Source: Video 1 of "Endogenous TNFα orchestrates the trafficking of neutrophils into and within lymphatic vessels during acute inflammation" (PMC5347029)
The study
The authors use intravital confocal microscopy of the inflamed mouse cremaster muscle to follow neutrophils around blood and lymphatic vessels, and test what the cytokine TNFα and other molecules do in their behaviour.

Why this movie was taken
It is part of the basic description of TNFα-stimulated tissue. A living, anaesthetised LysM-GFP mouse received TNFα (300 ng, intrascrotal). Green: GFP-labelled leukocytes (neutrophils are the brightest). Blue: endothelial cells, labelled in vivo with non-blocking Alexa647 anti-PECAM-1. Single panel, 3D reconstruction on a white background. The matching figure shows a post-capillary venule and an adjacent lymphatic vessel; neither is labelled in these frames. Recording began 4 h after TNFα, one stack per minute for 90 min. No clock is printed, only a colour-coded time bar; which part of the recording the file covers is unsure. View and magnification differ between first and last frames; the scale bar appears to read 30 µm in the last, and is hard to read in the first.

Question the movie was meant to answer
How do neutrophils behave in relation to the lymphatic vessel wall over time in TNFα-stimulated tissue?

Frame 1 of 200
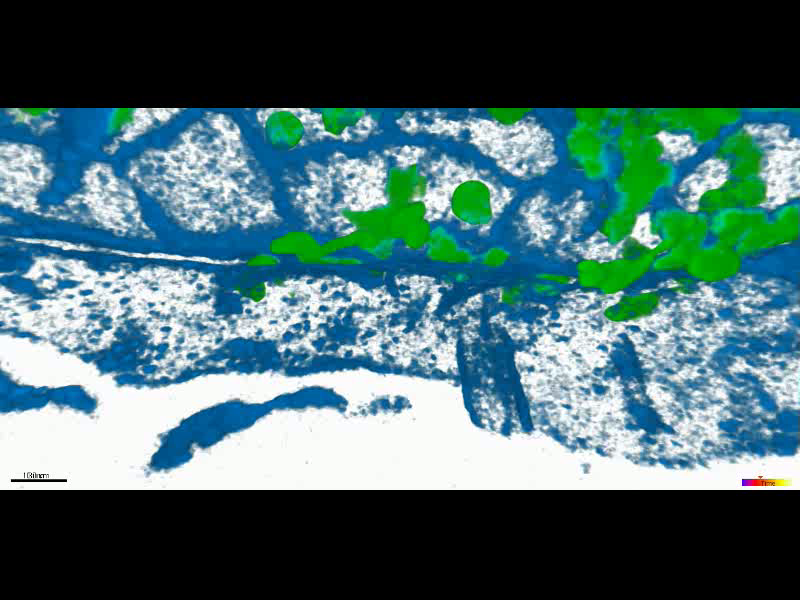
This is an inflamed cremaster muscle in which two vessel systems handle leukocytes in opposite directions: post-capillary venules deliver neutrophils from blood, and initial lymphatics drain fluid and take some cells toward lymph nodes. In other work, TNFα makes venular endothelium display selectins, ICAM-1 and chemokines, so neutrophils adhere, crawl and cross into the tissue. Lymphatic endothelium, with its looser junctions, can also present adhesion molecules and chemokines. The movie asks whether neutrophils that have left the blood reach a lymphatic wall, and whether they then enter it, crawl along it or move away.

PECAM-1 outlines two adjoining endothelial surfaces. The upper one has strong, broad junctions enclosing polygonal cells; the lower one is fainter and speckled, with only short stretches of junction. They are separated on one side by a narrow gap. The upper is probably the venule and the lower the lymphatic, since lymphatic PECAM-1 is often weaker, but this is inference.

Recruitment is already well advanced: LysM-GFP-bright cells, mostly neutrophils, crowd the upper vessel and its shared border with the lower one. Some are round, others elongated and irregular as if polarised for crawling. Only a few lie on the lower side, close to the border. One still image cannot show whether they are luminal, mural or interstitial.

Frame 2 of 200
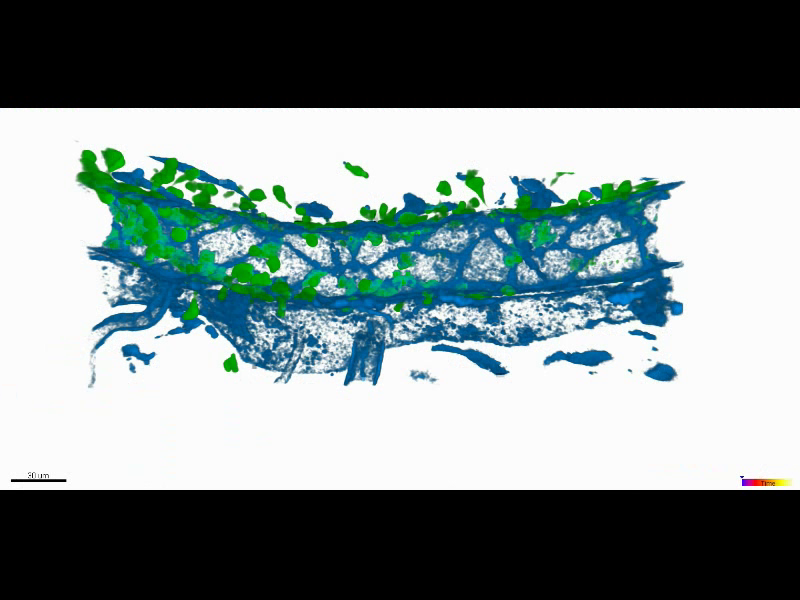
The time bar places this view at the start of the recording, earlier than the first frame, which was probably a preview from later and seen from the opposite side. No migration can therefore be read between the two, and the earlier description should not count as the starting state.

By this starting point, 4 h after TNFα, the tissue already holds many recruited neutrophils. They crowd one end of the strongly junctioned vessel, line both its edges and spread into the adjacent interstitium, where some are pear-shaped with a trailing tail, suggesting active crawling. Others look veiled by PECAM-1, so they probably lie inside or behind the wall. Few occupy the speckled vessel, so accumulation is local, perhaps reflecting local adhesion molecules or chemokines.

Narrow, capillary-like tubes reach the speckled vessel or the shared border. If they join the speckled vessel, it could be the venule, so my earlier assignment is less secure.

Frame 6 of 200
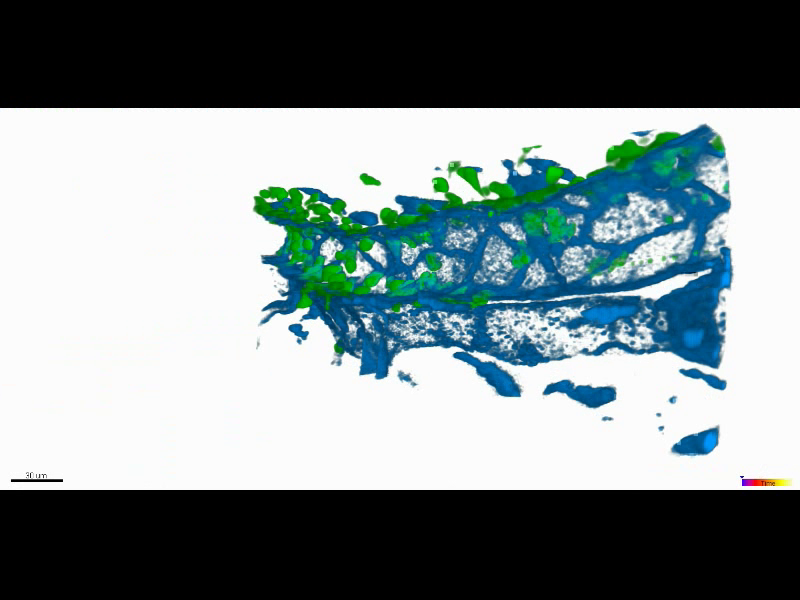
The tissue has not measurably advanced: the time marker stays at the start, and the neutrophils keep their shapes and neighbours while the reconstruction is turned. The pear-shaped interstitial cell, for example, still trails its tail beside the same endothelial fragments, so none of the apparent displacement is crawling.

The oblique view does clarify the starting anatomy. The two vessels appear as separate walls lying side by side, with an interstitial gap that opens toward the less crowded end. Neutrophils project beyond the outer edge of the strongly junctioned vessel, so some are probably outside or against its wall, whereas the PECAM-1-veiled cells stay within its outline, consistent with mural or luminal positions. The speckled vessel still carries few neutrophils from this angle, which supports a real local bias in accumulation. Which vessel is lymphatic remains unsettled, because I cannot see whether the narrow tubes open into the speckled vessel or merely cross it.

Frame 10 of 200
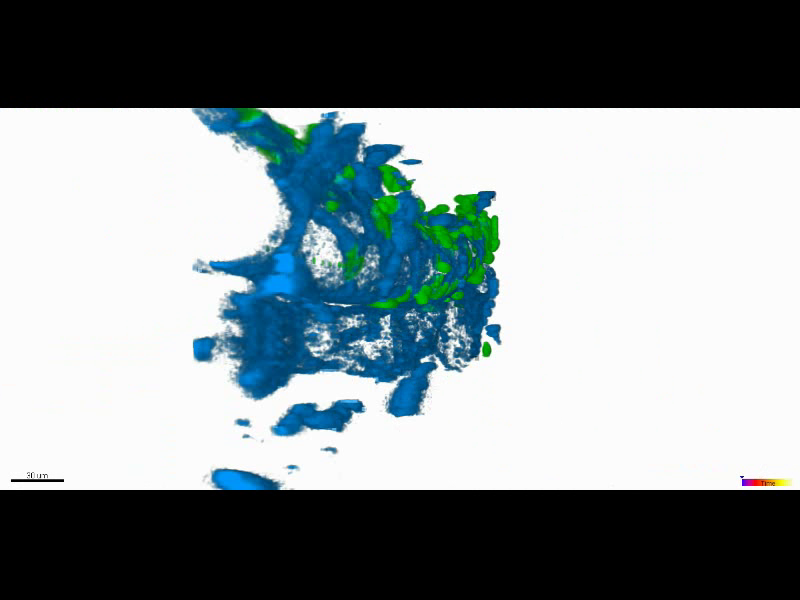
The tissue is still at its starting time point: the time marker has not moved, and the same neutrophils are being viewed nearly end-on and then from another side, so this interval gives no evidence of crawling, entry or exit.

The turn does add depth. The strongly junctioned endothelium curves like the wall of a wide vessel, and at the crowded end many neutrophils follow that curve, so they are probably attached to or within the wall rather than merely overlying it. The speckled vessel stays sparsely populated from these angles too, strengthening the case for a local difference in adhesion or chemoattractant.

A short PECAM-1-positive branch appears to join or abut the speckled vessel at the less crowded end, while a gap separates it from its neighbour. It is probably a blood capillary, but no open connection is visible. In another recording from this study, capillaries run along and across a LYVE-1-labelled lymphatic without being part of it, so contact with a capillary does not make the speckled vessel a venule.

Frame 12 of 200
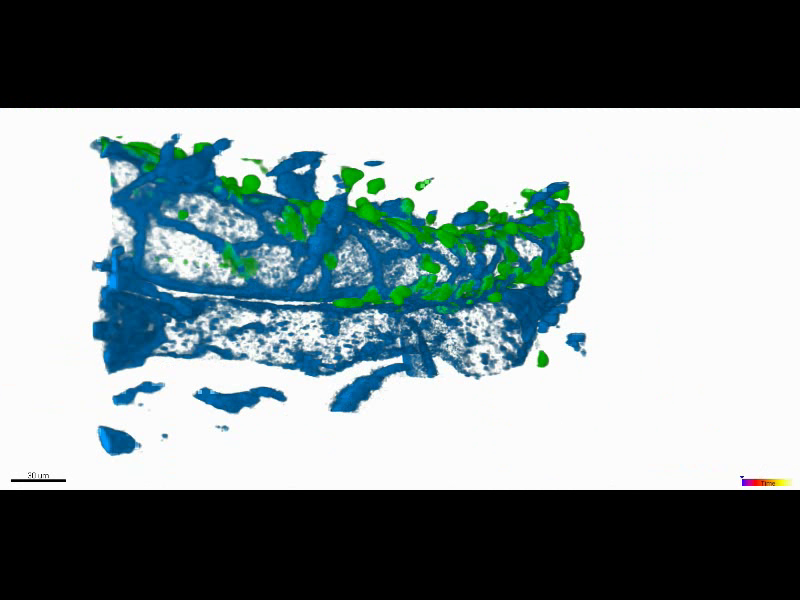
The tissue is still at its starting point: the time marker has not moved, and the neutrophils keep their neighbours while the reconstruction turns back to a side view, so this interval shows no crawling, entry or exit.

The side view does show that neutrophil accumulation follows the strongly junctioned vessel's length unevenly. Cells form a nearly continuous layer along its outer edge and crowded end, with a shorter line at the shared border. Several rounded cells bulge beyond the PECAM-1 outline, probably in the interstitium or on the outer wall, whereas an irregular, partly veiled cell lies within the outline, possibly crossing or lying beneath the endothelium.

Some of the bands I called junctions look several micrometres wide, too broad for simple cell–cell contacts. Rendering may thicken them, or some may be capillaries crossing the vessel, so they are weak evidence for its identity. The adjoining speckled vessel remains sparsely occupied.

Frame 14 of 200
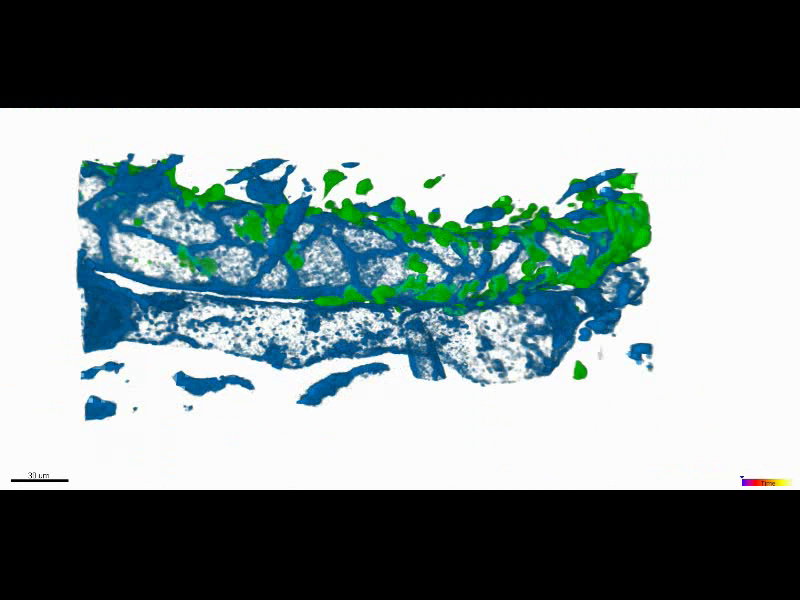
The tissue is still at its starting point. The time marker has not moved, and the neutrophils keep their shapes and neighbours as the reconstruction turns and enlarges, so the closer look shows no crawling, entry or exit.

The new angle shows how dense the accumulation is at the crowded end. Neutrophils there form a continuous, curved bank wrapping the side of the strongly junctioned vessel, so packed that single cells cannot be separated. This looks like cells held at or just outside the wall, perhaps by adhesion molecules, local chemokine or the basement membrane, although the end of the imaged volume lies here and may hide where the bank continues.

Along the shared border, the neutrophil line begins about where the gap between the two vessels closes. Cells there could be in contact with both walls, so their position alone cannot tell which vessel they came from or are heading to. The speckled vessel remains almost empty.

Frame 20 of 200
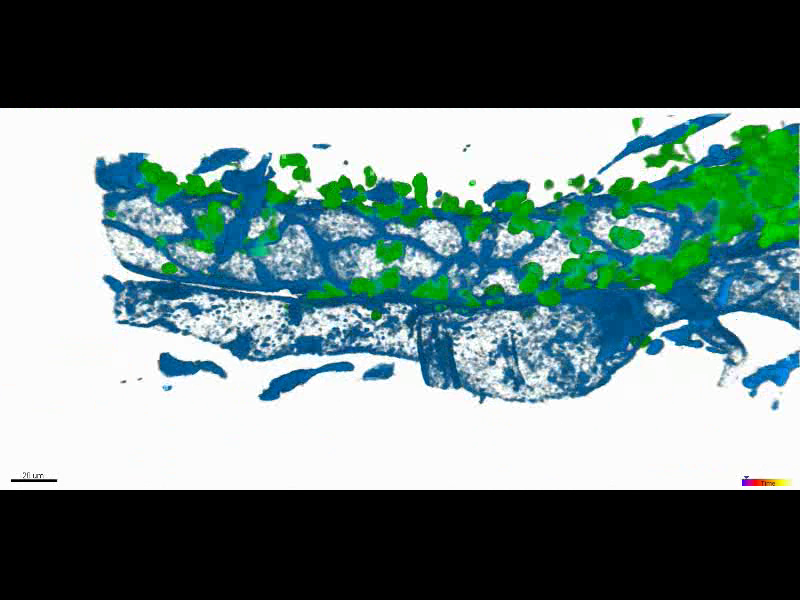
The neutrophils are now moving. The time marker has advanced slightly, and their arrangement changes while the endothelial framework stays recognisable, so this is more than the continuing turn and enlargement of the view. The single pear-shaped interstitial cell gives way to two tailed cells and then to a blunter group, consistent with crawling and shape change, although identities cannot be followed across these jumps. An isolated cell beside the speckled vessel disappears, and a rounded, partly PECAM-1-veiled cell appears within a previously clear part of the strongly junctioned wall. It could be crawling on or beneath that endothelium; its entry route is not visible.

The dense bank persists and resolves into many rounded cells, so local retention probably outlasts individual rearrangements. The speckled vessel continues beyond a narrow, PECAM-1-dense waist, where a thin branch appears to abut it. This could be a valve-like constriction of a lymphatic or a capillary–venule junction, so its identity remains open. It still carries very few neutrophils.

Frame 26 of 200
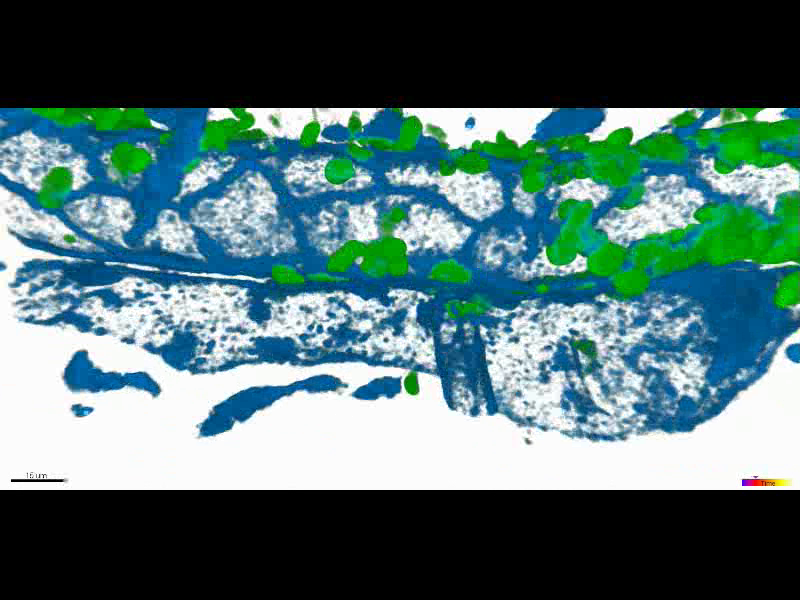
Neutrophils keep crawling, and a few now appear at the speckled vessel while its neighbour's wall stays crowded. The time marker advances, by roughly five minutes per step if the bar spans 90 minutes. One small, PECAM-1-veiled GFP signal sits where the narrow waist meets the shared border, and another, near a fold in the bulging segment, shifts position between time points. The veiling suggests cells inside, crossing or behind that endothelium. Their appearance at the border could mean transfer from the crowded side, but no cell is seen making that passage, and another neutrophil lies outside the opposite wall.

Within the strongly junctioned vessel, a long, irregular cell beside the oblique tube gives way to a lobed and then a rounded one, while a cell near the lower margin persists and then almost disappears. This fits start-stop migration driven by actin remodelling and changing adhesion.

The paired dense bands at the waist look like the two walls of a narrow tube, which at the starting time projected past the vessel's free edge, so they are probably a blood capillary crossing the speckled vessel rather than a valve. The assignment rests better on PECAM-1 strength: in another recording from this study, a LYVE-1-labelled lymphatic carries patchy PECAM-1 while neighbouring capillaries are bright and double-walled, which favours the speckled vessel as lymphatic.

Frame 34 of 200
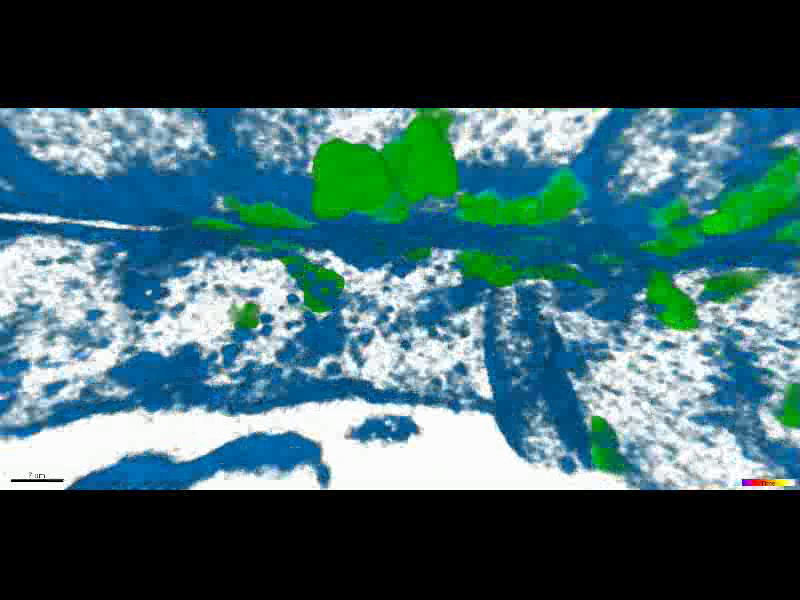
Neutrophils are now gathering at the speckled vessel, probably lymphatic, as well as along its neighbour. In the bulging segment, a cell pressed against the shared border is followed by a PECAM-1-veiled cell farther from it, and then by a pear-shaped cell nearer the border. Beyond the waist, where no cell was clear just before, an elongated neutrophil now stretches away from the border beside a smaller GFP signal. Others flank the waist at both ends.

PECAM-1 specks overlie several of these cells, placing the near wall between them and the viewer, so they could be luminal, intramural or behind the vessel. Their arrangement suggests entry from the border followed by crawling, but the time jumps hide any crossing, and the closer, shifted view may reveal cells previously hidden.

Along the border, neutrophils are long and flattened, probably squeezed between the two walls. A lobed cluster persists just across it, though its outline changes, so local retention continues alongside movement.

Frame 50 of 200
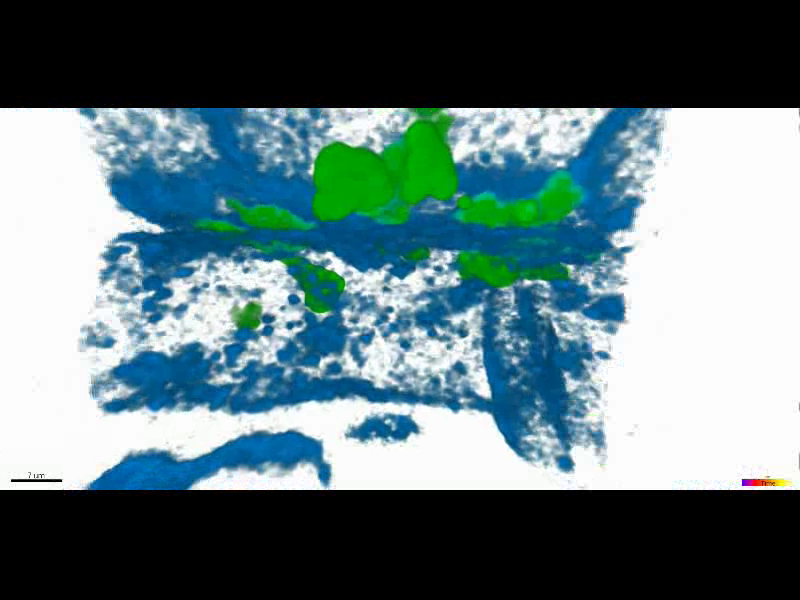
The neutrophils have not visibly advanced here: the time marker stays put, and cells keep their shapes and neighbours while the view enlarges and pulls back. The elongated neutrophil and others beyond the waist vanish together with the surrounding endothelium because the volume is cropped, so their loss is not exit or detachment.

The isolated segment preserves a useful arrangement. On the speckled vessel, probably the lymphatic, a PECAM-1-veiled neutrophil has a rounded body and a narrow neck reaching the shared border. A neutrophil squeezing through an endothelial gap could look like this, but so could one crawling on or beneath the wall with a trailing tail; a single time point shows no direction. Its body is about 5–6 µm across by the scale bar, and a neighbouring signal is smaller still, against roughly 10 µm for cells in the lobed cluster. These may therefore be cell parts partly hidden by endothelium, or simply lie deeper.

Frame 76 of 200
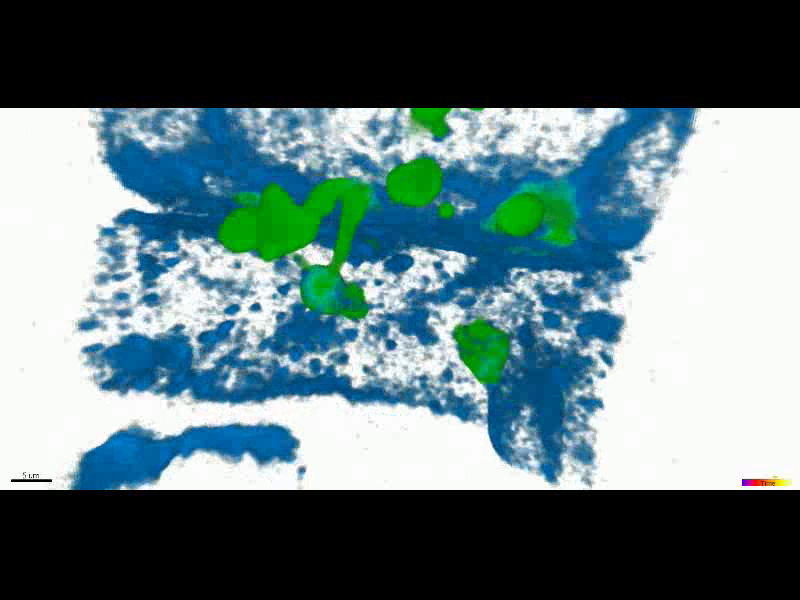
A neutrophil now appears to pass from the shared border into the speckled, probably lymphatic, vessel. The lobed cluster pushes an unveiled lobe across the border. Over about five minutes, with stacks shown roughly one minute apart, the lobe narrows into a body that takes on PECAM-1 signal, leading tip first and then throughout, while the long strand joining it to the cluster stays unveiled. Front before rear is the order expected of a cell squeezing headfirst beneath endothelium, though a cell passing behind the vessel could look similar.

The necked cell is less conclusive. Its body first slides about 5 µm along the border and 2 µm inward while the neck lengthens behind it, so the neck was a trailing tail. The body then thins to a strand along the wall and fades beneath the lobe, so no completed entry is seen.

Another veiled neutrophil leaves the border beside the waist and crawls away from it at about 5 µm/min, tail behind. It then shrinks and disappears roughly 10 µm short of the cut edge, so it probably moved out of the displayed depth, although detachment is possible. Later one appears beyond the waist, then over it, then on the near side, probably the same cell. This directed, tailed movement fits adhesive crawling rather than passive drift.

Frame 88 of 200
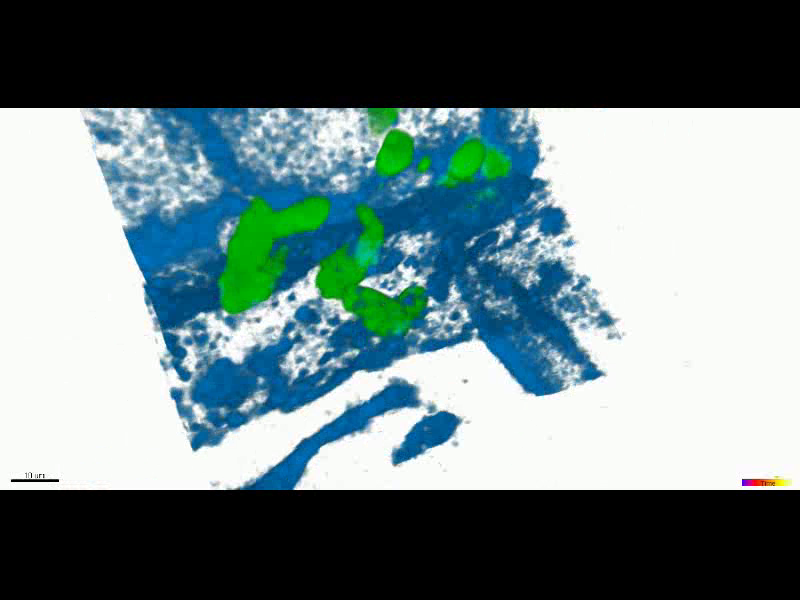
The neutrophil entering from the cluster now pulls its rear away from the shared border. The strand loses contact with the lobed cluster, then shortens and tapers while its body stays within the speckled, probably lymphatic, vessel. The strand was therefore that cell's own tail, touching the cluster. Tail shortening with the body held inside fits actomyosin contraction drawing the rear through a tight passage after the front has gripped the far side, but a tip still reaches the border, so passage looks incomplete. A compact patch of combined GFP and PECAM-1 sits where the unveiled tail meets the speckled body and holds its place while the tail shortens, as a site of passage would.

Below it, two PECAM-1-speckled bodies lie deeper in the vessel. The cell near the waist has gone, and one of these could be it, having crawled on toward the entry site. Meanwhile the cluster pushes a broad, unveiled lobe across the border, probably still outside the wall.

The recording is then held at one time and only the view turns, so the stillness is not a pause in crawling. From the new angle, PECAM-1 veils the middle of the tailed cell, between an unveiled tail and a mostly clear body. This fits a cell straddling endothelium, though overlying junctional signal could produce the same band.

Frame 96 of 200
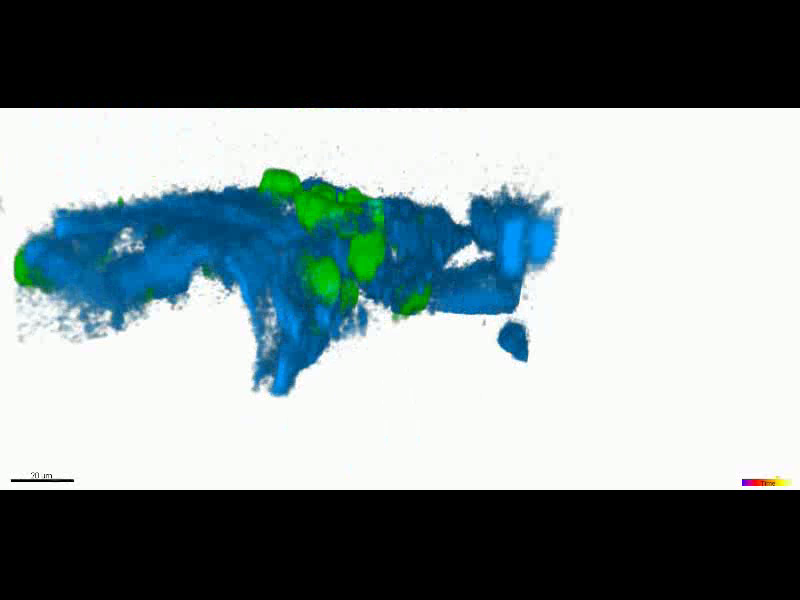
The neutrophils do not visibly migrate here: the time marker stays put, and the reconstruction tilts until the two vessels are seen almost edge-on. Cells that seem to appear below the cluster were probably hidden behind or beneath others.

The tilt does test the straddling interpretation. The PECAM-1 signal stays on the same middle part of the tailed neutrophil through much of the turn, whereas unrelated endothelium in front should slide off it. This favours close contact with endothelium there, consistent with a cell caught partway through the wall, though one pressed along its surface is not excluded.

The neutrophils also occupy clearly different depths. One rounded cell projects beyond the outer surface of the endothelium and is probably interstitial, while others lie much deeper, between parts of the speckled, probably lymphatic, wall. That fits a mixed population outside, crossing and inside, but the cropped volume does not show a complete wall around the deeper cells, so their luminal position remains probable.

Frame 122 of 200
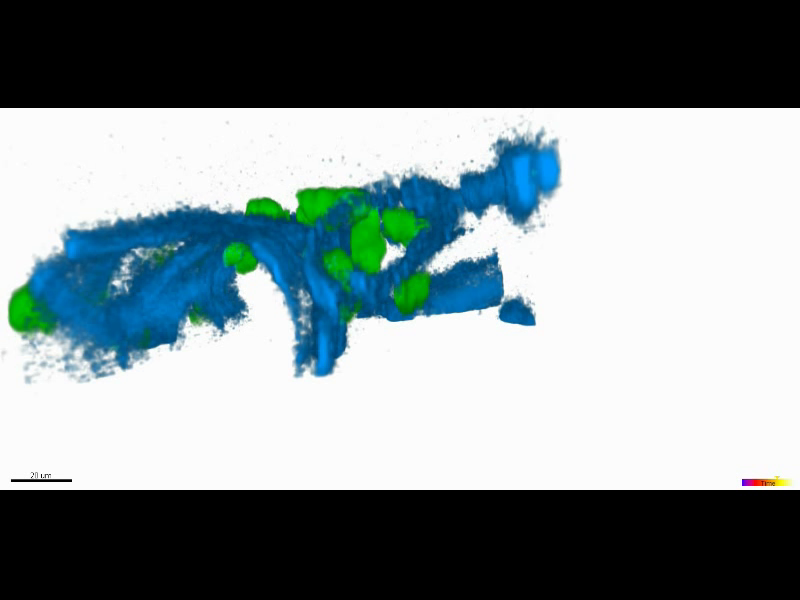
The neutrophils do not visibly migrate in this interval: the time marker holds, and cells keep their neighbours while the reconstruction tilts and then rocks slightly. A two-lobed neutrophil, or two in contact, seems to emerge beneath an arch of endothelium, but it is covered and uncovered as the view rocks, so this is not entry or squeezing.

The angle does separate sides of the wall. PECAM-1-positive endothelium forms a roof, with rounded neutrophils on top of it and the two-lobed signal, about 10 µm across, tucked underneath. Cells therefore occupy both faces of this sheet, which fits some having crossed it, though those below could have arrived another way.

Whether "beneath" means lumen is still open, since the arch is not closed below. The view also weakens my luminal reading of some deeper cells: one sits in an open angle between diverging endothelial strips, which could be interstitium between vessels or a lumen cut open by cropping.

